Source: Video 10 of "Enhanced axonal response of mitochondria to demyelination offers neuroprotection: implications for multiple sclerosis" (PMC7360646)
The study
The authors ask how mitochondria in neurons and their axons behave when axons lose myelin, using cultured mouse cerebellar slices, neuron cultures, mouse models and multiple sclerosis autopsy tissue.

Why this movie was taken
It is one of a set of live recordings of single Purkinje cell axons in wild-type mouse cerebellar slices, myelinated (Videos 1-5) or demyelinated with lysolecithin for 17 h (Videos 6-10). This one is probably demyelinated, but that is not certain. Lentiviral mEOS2 labels mitochondria green; a 405 nm laser turned those in the most proximal 50 µm of axon red just before filming. Red therefore marks mitochondria already there, and green marks unconverted ones from outside. The cell body side is on the left. Confocal stacks of the proximal 85 µm were taken every minute for 20 min; there is no printed clock or scale bar.

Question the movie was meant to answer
Do mitochondria enter or leave this stretch of axon during the recording, from which side, and how do the red and green ones behave?

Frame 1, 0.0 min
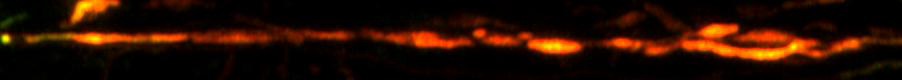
This is the first stretch of a single Purkinje cell axon, probably one treated with lysolecithin for 17 h to strip its myelin. Its mitochondria supply ATP, much of it for the pumps that restore ion gradients after firing, and they buffer calcium. Most axonal mitochondria normally sit docked, while a minority ride microtubules, carried outward by kinesin and back toward the soma by dynein. Losing myelin exposes more membrane and probably raises energy demand, so the experiment asks whether the cell body sends in more mitochondria.

Photoconverted mEOS2 acts as a birth mark: residents carry it, and arrivals from the soma or distal axon should not. At this moment residents almost fill the segment. Near the soma they form long, thin profiles nearly end to end; farther out they are shorter, thicker and clustered, with several lying side by side. The brightest cores only look mixed because their converted signal is at its ceiling; elsewhere most residents keep a small, even unconverted share. Toward the soma that share rises, so incomplete conversion is likely there, and only a largely unconverted body counts as a newcomer. A small compact spot at the soma-side edge and a faint strand ahead of it carry mixed label and are weak candidates. A dim, less converted profile near the distal end lies off the axon's line, as does the converted body beside the proximal axon; both probably belong to neighbouring processes. One frame cannot show which mitochondria are moving.

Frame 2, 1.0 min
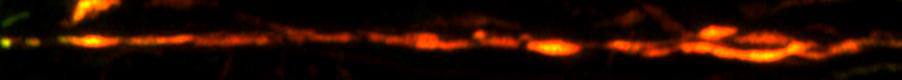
Mitochondria at the soma end of the axon are coming apart, while the residents farther out stay docked. The faint strand between the edge spot and the first resident has parted. Its outer portion has drawn outward, so the resident's soma-side profile now begins about 1.5 µm farther along, and a compact spot is left behind with clear axon on both sides. Two mitochondria that had lain end to end, one of them starting to slide outward, would explain this better than a single strand shortening, but one minute cannot prove it.

The first resident also no longer runs on smoothly into the thread ahead: a narrow, dim gap separates them, and its bright core has shifted only a fraction of a micron toward the soma. The distal clusters hold their positions, so this is not whole-slice drift. Sliding apart would again explain it, as would the start of Drp1-driven fission.

The compact spot carries both forms of mEOS2, so it need not be a newcomer. The edge spot keeps its place and its brightness. Entry from the soma is not shown: that needs outward progress of a largely unconverted body.

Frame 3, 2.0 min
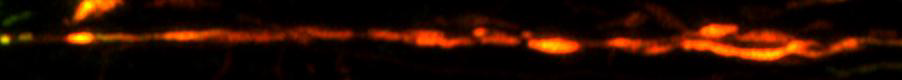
The first two residents are now pulling apart, while mitochondria farther out stay docked. The one nearest the soma has drawn in its far end and become a short, plump body, its core about a micron closer to the soma, although its soma-side end has barely moved. So this is not transport of the whole organelle. The thread ahead has shifted its brighter stretch away from the soma, and only a faint strand bridges the widened gap.

The opposite shifts fit overlapping mitochondria sliding apart, or one stretched mitochondrion whose matrix, carrying mEOS2, drains from a thinning neck before fission. The faint bridge holds a larger unconverted share than the thread ahead, and a continuous matrix should even out that difference. This slightly favours a separate organelle, though continuity cannot be resolved here. Motors tugging in opposite directions could drive either.

The compact spot between the first resident and the soma has moved nearly a micron somaward, toward the edge spot, which remains in place. This is the opposite of delivery and may be the start of a dynein-driven return; this minute gives no support for entry from the cell body.

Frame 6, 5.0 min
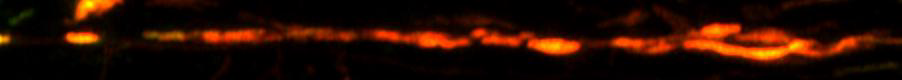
Mitochondria near the soma are now travelling in both directions. Outward, the faint strand beyond the plump first resident has become a distinct body about 4 µm long, leaving several microns of nearly empty axon behind it. Its trailing end moves at roughly 2 µm per minute. Resting mouse nerve axons in vivo move mitochondria at about 0.3 µm per second (PMC3876979), so kinesin here probably works against tethers or crowding, or in short bursts. Its label is more unconverted than the resident ahead, which supports a separate mitochondrion that slid free of the first resident. The resident ahead also draws its soma-side end outward by about 4 µm, while the distal clusters stay docked.

Somaward, the small mixed-label spot keeps moving about 1 µm per minute, reaches the edge spot by 3–4 min and is no longer separate at 5 min. This fits a dynein-driven return; it is probably leaving toward the cell body, or now lies over the edge spot.

At 4 min a faint, almost wholly unconverted strand extends about 1–2 µm outward from the edge spot. By 5 min it is gone, while unconverted signal at the first resident rises by about a fifth. A newcomer entering from the soma side and sliding alongside that resident would explain both.

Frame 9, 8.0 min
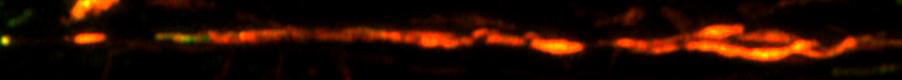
A largely unconverted mitochondrion now moves outward past the docked first resident, the best evidence so far for delivery from the soma side. It emerges at 6 min as a faint, thin body in the empty stretch, while the first resident loses about the same amount of unconverted signal. So it is probably the strand seen at the soma-side edge at 4 min, which had slipped behind or alongside that resident at 5 min. By 7 min the empty stretch is clear again and unconverted signal has joined the trailing part of the earlier mobile body; by 8 min it lies toward that body's front. It covers about 4 µm, then 2 µm, probably kinesin-driven with pauses hidden by minute sampling.

The first resident shifts only about half a micron outward. The earlier mobile body has slowed to under 1 µm per minute. Farther out, a converted resident reaches across the dark gap ahead of it and bridges it by 8 min, so residents too are being drawn outward. The newcomer's label stays localised, so overlap is likelier than fusion.

At the soma-side edge, the spot regains its more unconverted label, as expected if the converted body that had reached it has now left. It does not advance. Distal clusters remain docked.

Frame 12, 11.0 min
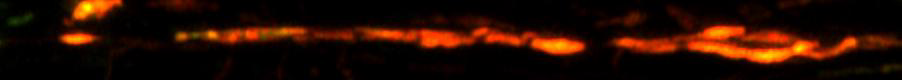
The largely unconverted mitochondrion keeps travelling outward, strengthening the case for delivery from the soma side. It barely advances in the first minute. By 10 min its signal lies about 4 µm farther, alongside the next resident, and by 11 min similar signal lies 3–4 µm farther still, toward that resident's far end, probably the same organelle sliding past. Its pause and surge fit intermittent kinesin runs. Overlap now makes its ends hard to trace, so limited fusion remains possible. The earlier mobile body also moves outward, its trailing end gaining about 2 µm, mostly between 9 and 10 min. Farther out, the converted bridge between two residents thins again while the resident beyond it gains signal, so some converted material has moved outward as well.

Nearer the soma, movement is reversed: the first resident shifts about 1 µm somaward at constant length, while the edge spot creeps out of view without ever advancing. Their similar steps could reflect slow dynein pulling or a shared local shift of the axon; the neighbouring process stays put, arguing against whole-slice drift. Distal clusters remain docked.

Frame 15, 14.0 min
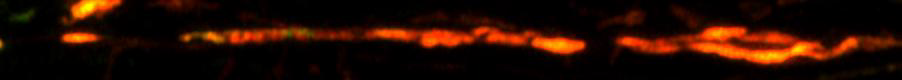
The newcomer pauses for two minutes and then starts outward again. Its unconverted patch alongside the next resident stays almost in place from 11 to 13 min, then by 14 min shifts about 1.5–2 µm, to that resident's far end. If this is one organelle throughout, its kinesin run was briefly interrupted, through docking or crowding against the residents it overlaps. Its signal stays patchy rather than spreading, which still favours overlap over full fusion. The earlier mobile body gains only about half a micron.

Farther out, the following resident's soma-side end thins and draws outward by roughly 1 µm, mostly by 14 min, so slow rearrangement continues just ahead of the group. The first resident has stopped its somaward shift, and the distal clusters remain docked.

At the soma-side edge, a weakly converted spot brightens again by 14 min. It could be the earlier spot returning or a new arrival; only outward progress would distinguish them. No mitochondrion is seen to enter or leave in these three minutes.

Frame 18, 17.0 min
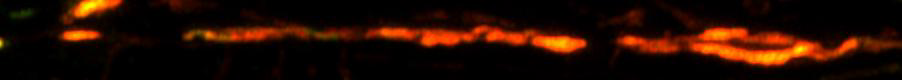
The newcomer carries on outward and then slows, so its earlier stall was a pause and not permanent docking. The largely unconverted patch advances about 1 µm in each of the first two minutes and hardly at all in the third, a little over 2 µm in all. It now lies beyond the resident it had been sliding past, over the faint stretch leading to the following one. Behind it, the resident's far end stays in place and looks mostly converted. A patch that leaves its neighbour intact and unmixed argues further for overlapping, separate mitochondria over full fusion. This slow creep probably reflects kinesin pulling in short bursts through a crowded axon.

The earlier mobile body shows almost no net movement, so it has probably redocked. The first resident and distal clusters also hold still, and nothing visibly leaves. The edge spot dims, then returns in the same place, so it is probably drifting in and out of view; there is no new evidence of entry.

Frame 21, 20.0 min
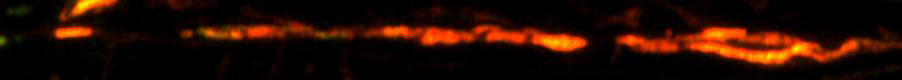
A second largely unconverted body appears at the soma side. By 18–19 min faint unconverted signal projects from the edge spot, and at 20 min a small body stands clear of it, about 1 µm outward, while the spot itself stays put. It is probably another mitochondrion entering from the soma, but it is dim and seen apart in only one frame.

The mixed-label body that moved earlier is rearranging rather than fully redocked, as I had suggested. By 19 min a small, mostly converted fragment sits apart at its soma side, while the rest now begins about 1 µm farther out. Fission could do this, but a daughter should inherit the parent's label mix, so overlapping mitochondria sliding apart seems likelier.

The first newcomer creeps on by about 1 µm until 19 min and then pauses, clear of the resident it passed and still largely unconverted, so probably unfused. The first resident steps about 0.7 µm somaward between 18 and 19 min at constant length; the mitochondria ahead do not share that step, so brief dynein pulling is plausible. Distal clusters remain docked.

Over 20 minutes, this axon therefore shows one probable newcomer from the soma side advancing intermittently, a second possible one at the end, one small mitochondrion probably returning to the soma, and residents that rearrange only in the soma half. This recording alone cannot show that demyelination caused it.

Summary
Mitochondria supply the ATP an axon needs to restore ion gradients, and a mobile minority is carried along microtubules, typically outward by kinesin and back by dynein. In this axon, probably demyelinated, the distal clusters lying side by side stayed docked and activity was mostly in the soma half, where it ran both ways. From 1 to 5 min, a small mixed-label mitochondrion moved somaward to the edge of view at about 1 µm per minute and was no longer separate. Over the same minutes a larger mixed-label mitochondrion slid free of the first resident and moved outward at roughly 2 µm per minute, and converted residents ahead also drew outward. At 4 min a largely unconverted mitochondrion showed at the soma-side edge; it probably passed the first resident at 5 min, emerged beyond it at 6 min and reached the mixed body by 8 min, about 4 µm per minute. It passed alongside the next resident by 11 min, paused to 13 min, and crept on until 19 min. If the patch is one organelle throughout, it averaged about 1 µm per minute after 8 min, which suggests kinesin bursts through a crowded axon. Meanwhile the first resident made small somaward steps. By 19 min the mixed body had separated into two parts, and at 20 min a second unconverted body stood just inside the soma-side edge. Distances assume that the view spans 85 µm. Converted label nearly fills the view although only 50 µm was to be converted, so true distances and speeds may be smaller.

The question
Largely yes, for the soma side. One mitochondrion probably entered from there: its largely unconverted mEOS2 marks it as an outsider, and it lies progressively farther out from 4 to 19 min. The link between the 4 min strand and the 6 min body rests on a brief rise in unconverted signal at the first resident, and overlap between 9 and 14 min also weakens the tracking. A second, dimmer candidate appears at 20 min. One small mixed-label mitochondrion probably left toward the soma by about 5–6 min, though it could have stopped over the edge spot. No entry or exit was seen at the distal side. Converted residents in the soma half rearranged, with net outward movement of label, while the distal ones stayed put. One axon without a myelinated comparison cannot show an effect of demyelination.

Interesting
1. The newcomer slid past residents without visibly sharing its label. It may be passing without fusing, perhaps because contacts are brief or fusion is restrained. Moderately sure, since overlap is unresolved. Super-resolution imaging with separate matrix and outer-membrane labels, with and without Mfn2 or Opa1, would test this.

2. Departure of the mobile mitochondria left about 8 µm of axon near the soma with little mitochondrial signal, possibly within the axon initial segment. The opening is clear, but its importance is a guess. Labelling ankyrin-G and imaging a local ATP sensor for longer would show whether the gap persists and lowers ATP.

3. A small mitochondrion returned somaward and the first resident stepped the same way, while their neighbours moved outward and the distal clusters never left. Docking and motor balance may differ between individual mitochondria. Fairly sure of the motion, unsure of the cause, since a local axon shift could mimic the first resident's steps. Faster imaging with an axon-membrane marker, plus dynein inhibition or syntaphilin loss, could separate these explanations.

